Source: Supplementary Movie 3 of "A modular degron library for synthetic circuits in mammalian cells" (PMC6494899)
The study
The authors build a set of degrons (tags that alter protein half-life) and use them in human HEK-293 cells to tune gene-expression systems, including a synthetic circuit with a doxycycline sensor (rtTA), a time-delay element (TtgR-VP16), a translational repressor (L7Ae) and a fluorescent reporter.

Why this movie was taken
It is a control with part of the circuit only. HEK-293 cells were transfected with rtTA and the reporter, and doxycycline was added; TtgR-VP16 and L7Ae are absent. The reporter is Fast-FT, a fluorescent timer protein with a blue form that matures into a red form, carrying the destabilizing tag 3xUbVR and expressed from a doxycycline/rtTA-responsive promoter. Three panels, labelled in the frames: bright-field (top left), Fast-FT blue (top right), Fast-FT red (bottom left). Images were recorded every 20 min for about 40 h; the printed clock is h:min:s. Scale bar 100 µm.

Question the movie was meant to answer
With only the trigger module and the reporter present, how do the blue and red signals in the cells behave over time after doxycycline is added?

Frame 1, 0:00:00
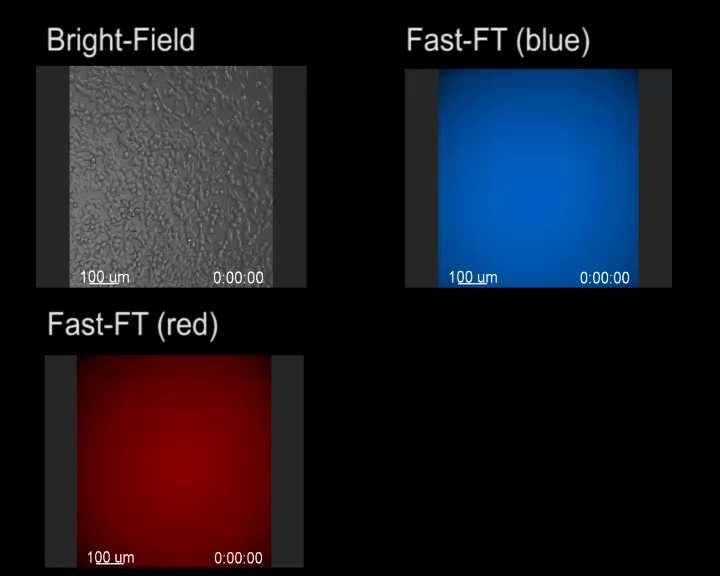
These HEK-293 cells carry a two-part gene switch: rtTA, a transcription activator that binds its promoter strongly only when doxycycline is bound, and a Fast-FT reporter under that promoter. Doxycycline diffuses into the cells, so rtTA should start transcription within minutes, but mRNA and protein must then build up. In other work, new Fast-FT becomes blue within tens of minutes and matures to red over several hours at 37 °C. Blue therefore reports recent synthesis, and red reports molecules that have survived. The 3xUbVR tag, built from ubiquitin, should send the reporter to the proteasome, so degradation competes with maturation and probably limits how much red accumulates. Without TtgR-VP16 and L7Ae, no delayed repressor can shut off translation, so the control asks what the trigger and reporter do alone.

At time zero the switch has produced no detectable reporter. The cells form an adherent, subconfluent layer, many spread or elongated and some rounded, with open substrate left for growth. Neither Fast-FT channel resolves a single cell: the smooth glow, fading toward the edges, is background rather than expression. Low leaky expression beneath it cannot be excluded.

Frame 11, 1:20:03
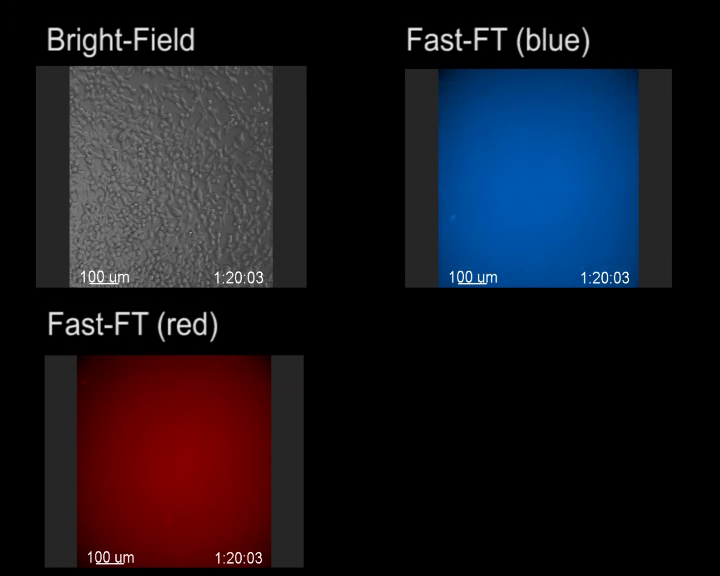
The switch is probably beginning to produce reporter, starting with one cell or small group near the left margin of the layer. A faint Fast-FT blue spot is barely visible there at about one hour and clearer at 1:20, while the rest of the layer stays below detection. This delay fits the time needed for doxycycline-bound rtTA to drive transcription, mRNA to be translated and the blue chromophore to form. The early cell probably received more plasmid, since transient transfection delivers very uneven copy numbers. One faint spot could still be autofluorescent debris, although its gradual brightening in place favours expression.

No matching red signal accompanies the spot, as expected if its Fast-FT molecules are too young to have matured, with 3xUbVR perhaps removing some first. The slight fall in the diffuse blue glow is probably bleaching of background, not reporter loss. The cells remain attached, with fewer looking rounded, though a focus change could contribute.

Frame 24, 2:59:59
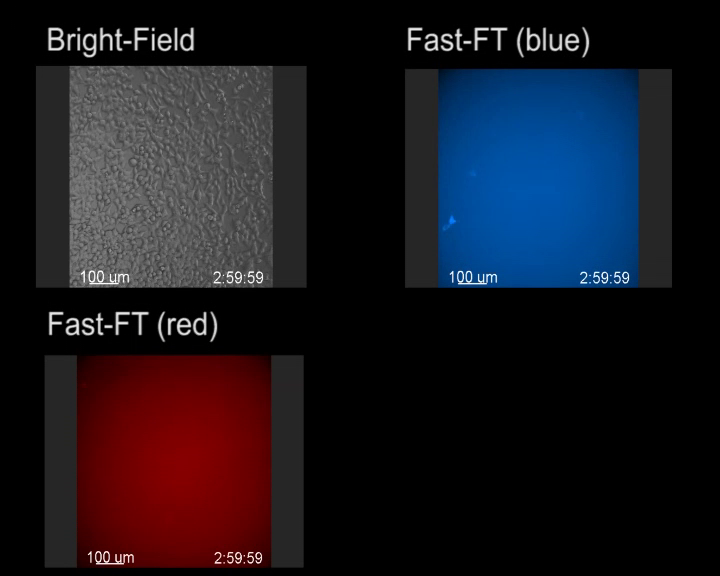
The switch is now clearly making reporter in the first responders, where Fast-FT synthesis is outpacing its loss to degradation and maturation. The early blue source near the left margin brightens steadily, most obviously from about 2:00. It resolves into an angular bright body with a fainter elongated part beside it, either a neighbouring cell or a process of the same one. Growing brightness and a cell-like shape make the earlier debris explanation unlikely.

A second cell, a short distance away, becomes faintly blue at about 2:00, and a third possible spot on the opposite side is barely above background by 2:40. Cells therefore cross the detection threshold one by one, probably because they carry different doses of rtTA and reporter plasmid, although doxycycline reaches them all.

No red cell is visible yet, even where blue is strongest. The reporter is probably still too young to have matured, but removal through 3xUbVR or the bright red background could also hide a small mature pool.

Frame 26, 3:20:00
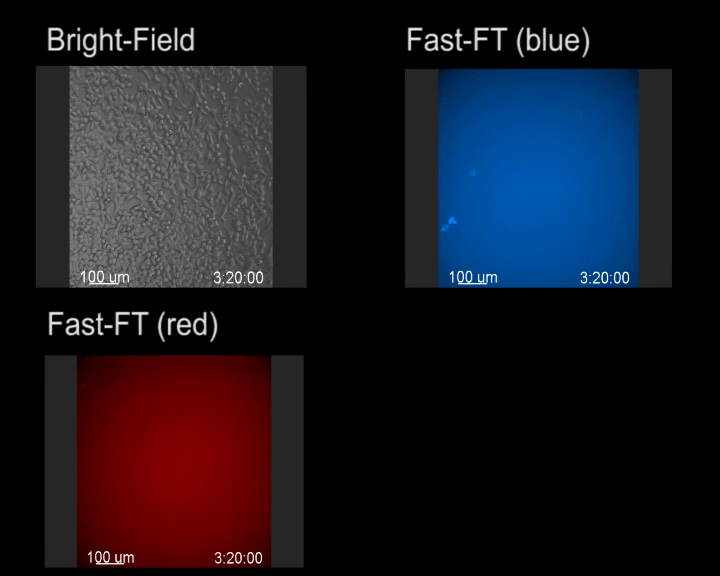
Reporter synthesis is still outrunning loss in the responding cells, and the switch is recruiting more of them. The possible third responder, on the far side of the field, is now a faint but distinct patch of Fast-FT blue in the same place, so it is probably a real expressing cell. The second has also become slightly clearer. The elongated partner of the brightest cell has gained signal and now looks like a separate body with a dimmer interior, which favours a neighbouring cell over a process. The two could be sisters that inherited plasmid from one transfected parent, but their division was not seen.

None of these cells has a matching red signal, so mature Fast-FT remains below detection some two hours after blue first appeared. A barely visible red speck near the upper left margin has no blue counterpart; it is more likely autofluorescent material than matured reporter.

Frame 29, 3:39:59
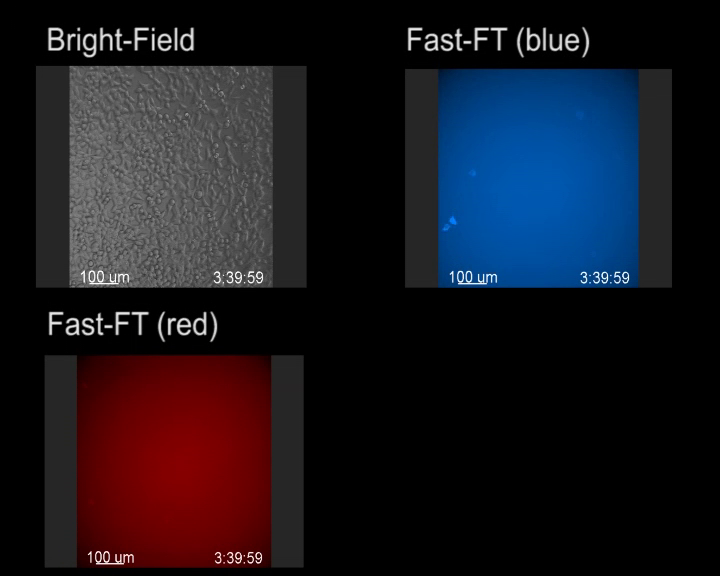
The oldest reporter in the leading cell is probably beginning to mature. A barely visible Fast-FT red spot now appears at the same position as the brightest blue cell near the left margin, about two and a half hours after blue was first suspected there. That lag and the match in position fit Fast-FT's blue-to-red conversion. They also suggest that some molecules escape 3xUbVR-driven degradation long enough to mature. The signal is close to background, so it needs to persist or grow; slight bleed-through from blue remains possible. The separate red speck near the upper left margin still has no blue partner.

Synthesis continues meanwhile. The leading cell stays strongly blue despite the start of conversion, and its neighbour looks more compact and distinct, probably because it changed shape. The second and third responders persist in place, and a very faint blue patch near the lower right margin may be another cell approaching detection.

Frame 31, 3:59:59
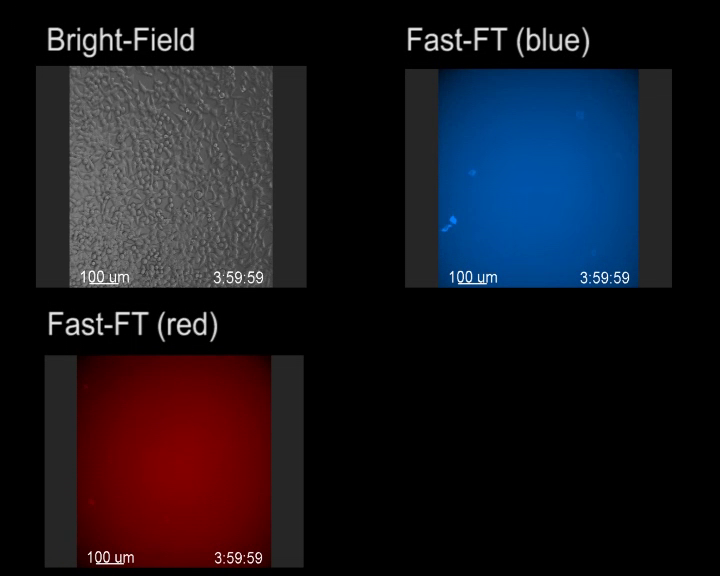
The leading cell is now very likely accumulating mature Fast-FT. Its red spot has persisted and roughly doubled over background, still aligned with the brightest blue cell near the left margin. Blue in this cell sits at the top of the display range, so it could still be rising unseen and steady blue cannot by itself rule out bleed-through. However, blue was already near that ceiling at 3:00 without any red, and the clearly blue neighbour still has none, so maturation fits better. Some reporter must therefore outlast its blue stage despite 3xUbVR. Continued strong blue means new synthesis is replacing molecules lost to maturation and degradation. The unpartnered speck near the upper left margin is also slightly clearer, so sharper focus or a dimmer background may contribute to the gain.

The switch is still recruiting cells slowly. The third responder has a more distinct outline, and the faint patch near the lower right margin persists in place, favouring a real, weakly expressing cell. None of these later cells has detectable red, consistent with younger or smaller reporter pools. The leading cell's neighbour has stretched out again, as a living, motile cell would.

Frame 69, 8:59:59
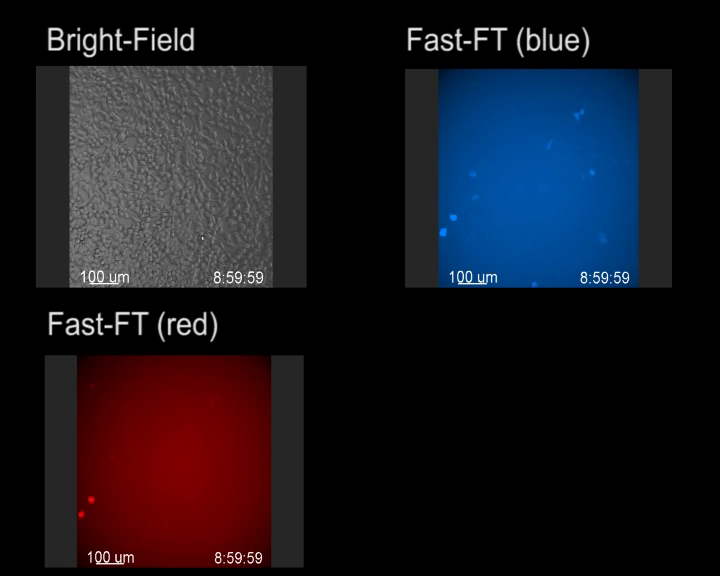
The switch now runs far enough in the two brightest cells for mature Fast-FT to build up. Red in the leading cell climbs steadily, and its neighbour follows, faintly from about 5:40 and strongly by 8:59, a little over three hours after its own blue could be told apart from the leader's at about 2:20. The leader needed roughly two hours and twenty minutes. This repeated order makes bleed-through or focus poor explanations for the red. The neighbour's blue catches up with the leader's, and both then sit at the ceiling of the display while red rises, so a balance between synthesis and loss is possible but further growth in blue would be hidden. 3xUbVR evidently does not clear all reporter before it matures.

The third responder brightens by 6:20, then becomes forked, through either spreading or division, and shows very faint matching red from about 7:00 to 7:20. Several dim cells join in blue, including one in the upper interior and one near the right margin, without clear red. Expression is still spreading, with no sign of shut-off, as expected without L7Ae.

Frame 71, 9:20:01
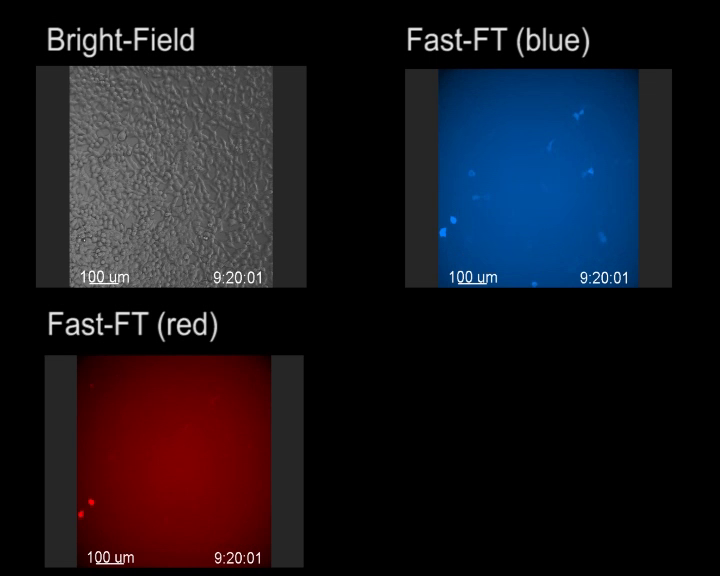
The reporter system shows no large shift over these 20 minutes, as far as a display at its ceiling can tell for the brightest cells, and most of the change is in cell shape. The two brightest cells keep strong blue and strong red together, so new Fast-FT is still being made while a matured pool persists. The inner cell of the pair shifts slightly toward the other, and its red signal moves with it, confirming that both forms sit in the same living cell.

The dimmer cells are remodelling. The compact cell in the right interior becomes wedge-shaped and now nearly touches a fainter patch that was already beside it, so a spreading process or a weakly expressing neighbour is likelier than a fresh division. A dim cell near the left pair gains a faint extension or partner. The second responder continues a decline that began around 8:40 and has lost about a third of its blue since then; weakening synthesis, flattening or a shift out of focus could each explain it. The third responder's red remains barely detectable, so its mature pool is still small.

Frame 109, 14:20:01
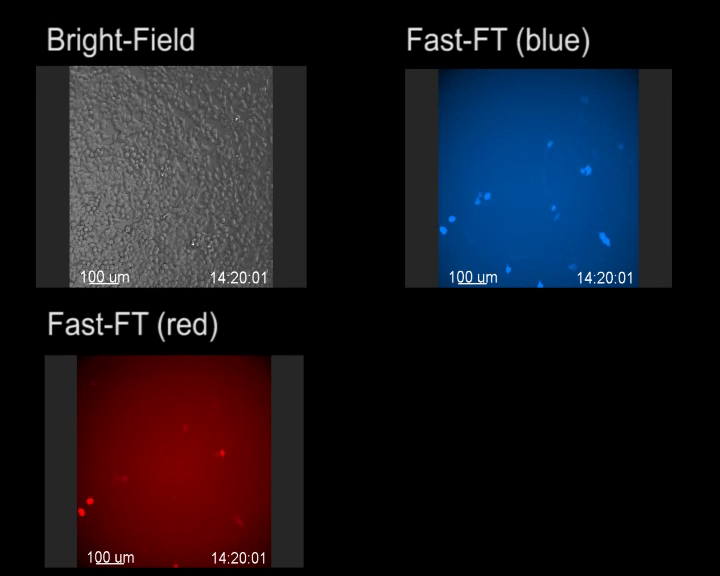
The switch is still recruiting cells without coordinated shut-off, but sustained expression across the field hides different fates in individual cells. The right-interior source brightens and resolves into two adjoining bodies by 11:00, and its red appears around 11:40 and strengthens. The upper-interior and lower-right cells and the cell at the lower edge become red by about 12:20, and so, faintly, does the dim group near the left pair. The lower-right cell was weakly blue for hours beforehand, so detectable red probably depends on the size of the reporter pool as well as its age. New blue cells keep appearing, among them a central pair and a cell near the right margin from about 13:00, while the leading pair holds both signals.

Two early responders lose blue instead. The second fades below detection by about 12:00, completing the decline seen earlier. The third separates into two bodies around 11:00; the lower then fades to near background by 14:20, while the upper persists, dimmer than before. Division and plasmid dilution, with 3xUbVR removing reporter as synthesis weakens, could explain the third, though focus, spreading or failing health are alternatives. Small clusters of bright, rounded cells in the layer could be mitotic or dying.

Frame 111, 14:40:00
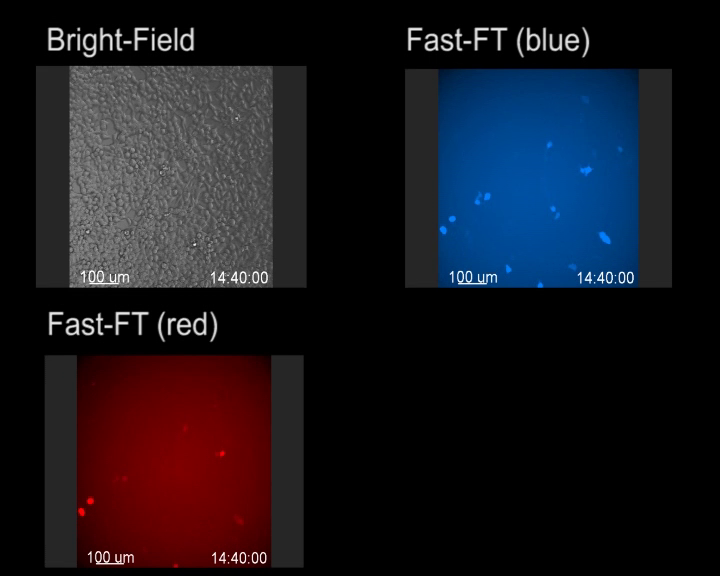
Reporter output stays nearly steady over these 20 minutes in the established cells, and most of the change is again in cell shape. The leading pair keeps strong Fast-FT blue and red, so synthesis continues alongside a persistent mature pool, still with no shut-off.

The two adjoining bodies in the right interior spread into a more angular, branched outline. Their red signal also extends sideways, which suggests mature reporter moving with the cytoplasm as the cells change shape, or a small mature pool in the second body. The lower-right cell becomes broader and more compact with little change in red. The cell near the right margin is the exception: its blue rises by about a third here, continuing a climb that began around 13:00. Ongoing synthesis in a young responder therefore explains its gain better than shape alone, although it also looks smaller and sharper, and rounding up would concentrate reporter.

In the layer, some bright, rounded cells fade while others appear near the lower left. This quick turnover would suit passage through mitosis better than lasting death, but a focus shift could contribute.

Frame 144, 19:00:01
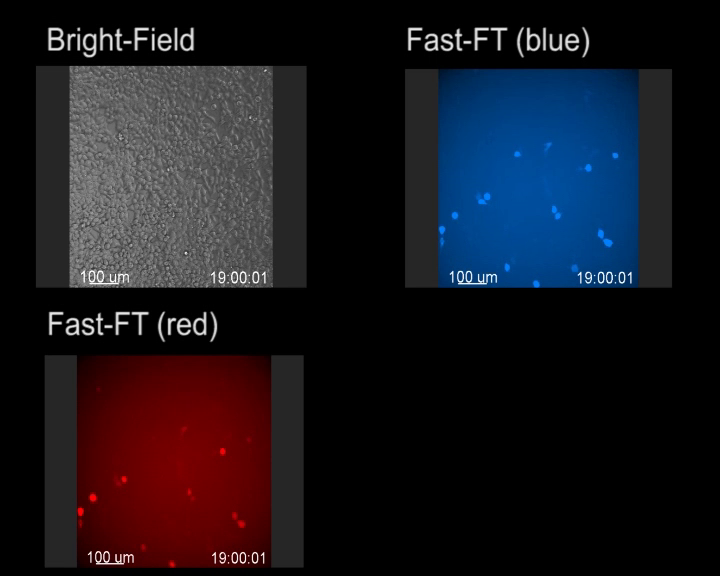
The reporter pool is ageing across the population: mature Fast-FT is accumulating in many later responders while synthesis continues, still with no coordinated shut-off. Red strengthens in the dim group near the leading pair, becomes visible in the central pair from about 16:00 to 16:20, roughly four hours after its blue, and emerges faintly near the right and lower margins. Their blue persists, so production still replaces molecules lost to maturation and 3xUbVR-driven degradation. A newly blue upper-interior cell, first visible around 15:20, has no clear red yet, consistent with a young pool.

The lower-right body becomes two-lobed, then separates into two cells that both carry blue and brighter red. Division probably shared reporter and plasmid between them, although two touching cells moving apart is possible. A second blue-and-red body beside the marginal leader by 18:20 could be a daughter or an arrival from outside the field.

The right-interior cell rounds up, which may concentrate its reporter, while the body adjoining it fades to a faint patch. The older upper-interior cell stretches and dims in blue, and the remaining body of the third responder fades to a very faint patch, through thinning or weaker synthesis, so individual fates still differ.

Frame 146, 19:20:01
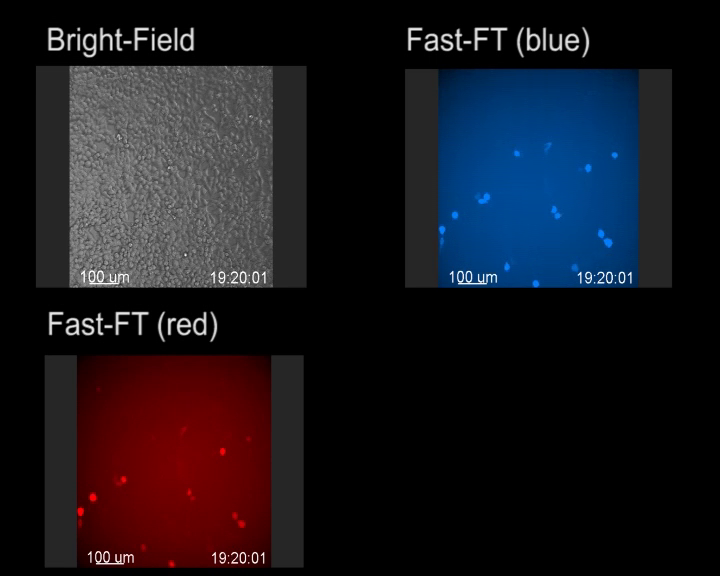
The reporter system changes little over these 20 minutes. The same cells hold Fast-FT blue at similar strength, although the brightest are at the display ceiling and could hide small gains, and the established red cells keep their mature pools. Neither shut-off nor a burst of new expression is visible.

The one possible advance is in the upper-interior cell that turned blue around 15:20. A barely visible red spot now lies at its position, about four hours later, longer than the lag in the leading cell and similar to that in the central pair. This would fit a young pool starting to mature, but it is near background and must persist to count.

Otherwise the cells are mainly changing shape. The older upper-interior cell looks more hooked, the right-interior cell slightly more angular, and two bodies in the left group sit closer together, consistent with living cells adjusting their edges. The third responder's faint remnant near the upper right of the layer is barely above background in this frame. The lower-right pair stays together with both signals in each cell, which suits recent sisters but does not prove division.

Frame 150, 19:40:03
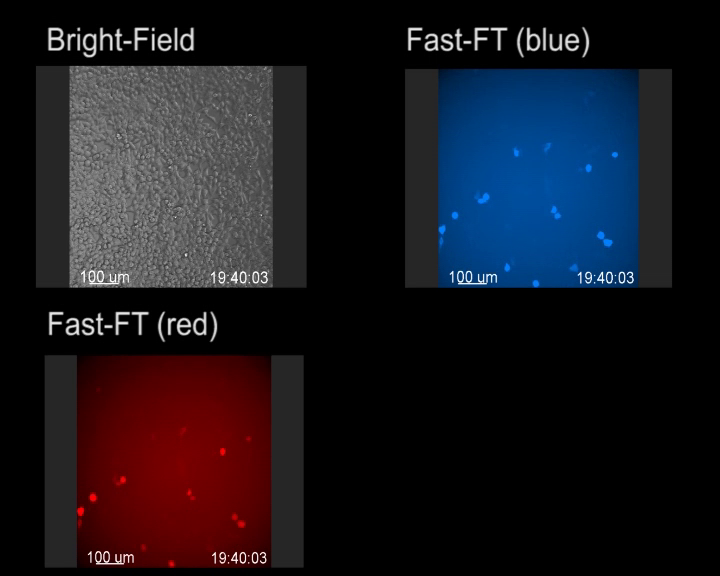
The switch gains no established new responder nearly 20 hours after induction. The very faint, elongated patch of Fast-FT blue near the upper right of the layer is the remaining body of the third responder: it has stayed at that place since the two bodies separated, fell almost to background 20 minutes ago and now returns to its earlier strength. Such a brief dip suits a small change in focus or cell thickness better than synthesis stopping and restarting. Its signal is far below its early peak, so its output is probably low.

The upper-interior cell's barely visible red spot is still in place, modestly strengthening the case that its young pool is maturing. Its blue body has stretched from compact to elongated at similar brightness, suggesting spreading rather than a change in synthesis.

Elsewhere, established cells keep both signals, with no shut-off. The lower-right pair changes outline, the upper cell becoming rounder and sitting closer to its partner, while the dim cell near the lower margin becomes more angular. Both changes suit living cells remodelling their edges.

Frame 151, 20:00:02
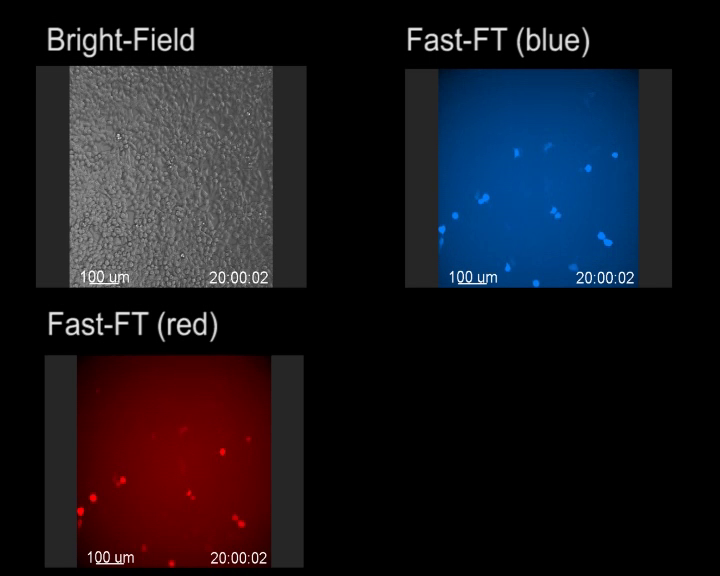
The reporter system stays close to steady: the established cells keep both Fast-FT signals at similar strength, as far as a display at its ceiling shows, with no shut-off at 20 hours. The third responder's faint remnant near the upper right of the layer persists in place with a similar elongated outline. It has neither recovered its early brightness nor faded out, so a low rate of synthesis probably still matches loss there.

The upper-interior cell that turned blue around 15:20 keeps its red trace in a third successive frame, and the trace is now a little stronger above background. That supports maturation of a young pool rather than a passing speck.

The other changes are mainly in shape. That cell becomes more angular, the upper member of the central pair looks more lobed, and the dim cell near the lower margin broadens. The lower-right pair stays in contact. Such changes without a clear shift in signal suit attached cells adjusting their edges.

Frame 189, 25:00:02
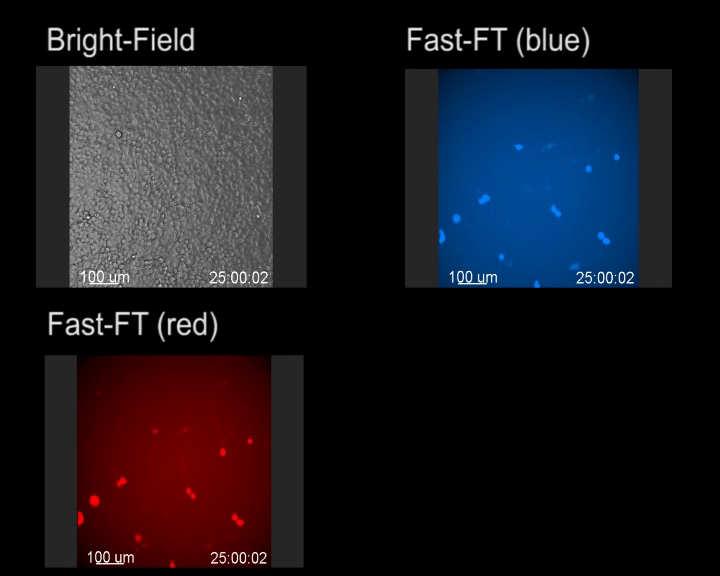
The reporter pool keeps ageing while the switch stays on. Mature Fast-FT gains most in cells that were still mainly blue: the right-margin cell's red climbs steadily through these five hours to more than twice its starting strength, and the small cell near the lower margin, left of centre, becomes rounder and clearly red. The upper-interior cell that turned blue around 15:20 has a distinct red spot by about 21:20, some six hours after its blue, and it keeps strengthening to 25:00, confirming the earlier tentative reading. Clear red therefore depends on pool size as well as age. A slightly darker red background may help, but established cells keep strong blue, so synthesis continues.

In the left group, the dimmer partner gains red and the bodies draw together. The leading pair stays bright in both forms: the inner cell enlarges late, while the margin cell and its companion become one continuous body, probably through close contact; fusion is not shown.

The third responder's remnant near the upper right persists but rounds up and stays faint. The older upper-interior cell keeps fading in blue while its red holds, suggesting weaker synthesis or thinning. The surrounding layer looks more continuous, consistent with growth.

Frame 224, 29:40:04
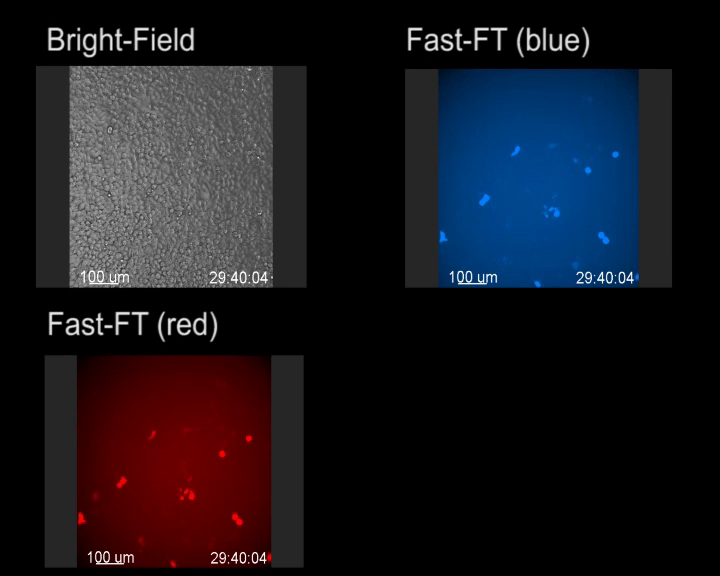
Cell loss is now reshaping the reporter population while the switch stays on in the survivors. The upper member of the central pair swells and starts breaking up around 25:40 and by 26:40 has become a cluster of small bodies. The cluster still carries both Fast-FT forms at 29:40, which strongly suggests apoptotic blebbing and fragmentation; reporter is being packaged with cytoplasm rather than cleared by 3xUbVR.

Two other cells are lost abruptly. The small cell near the lower margin loses its blue and most of its red between 26:40 and 27:00, and the inner cell of the leading pair does the same between 28:40 and 29:00; each leaves only a faint red trace. Losing mature red within 20 minutes fits rupture or detachment far better than degradation or promoter shut-off. The rounding and enlargement noted earlier may have preceded death. Reporter load, transfection stress or light exposure are possible causes.

Survivors, including the lower-right pair and right-margin cell, keep both signals. The upper-interior cell elongates, and a faint blue patch gains signal beside the right-interior cell from about 25:40, either a new weak responder or the faded adjoining body brightening again. A cell already carrying both forms appears at the lower-right corner by 29:00, probably by migration.

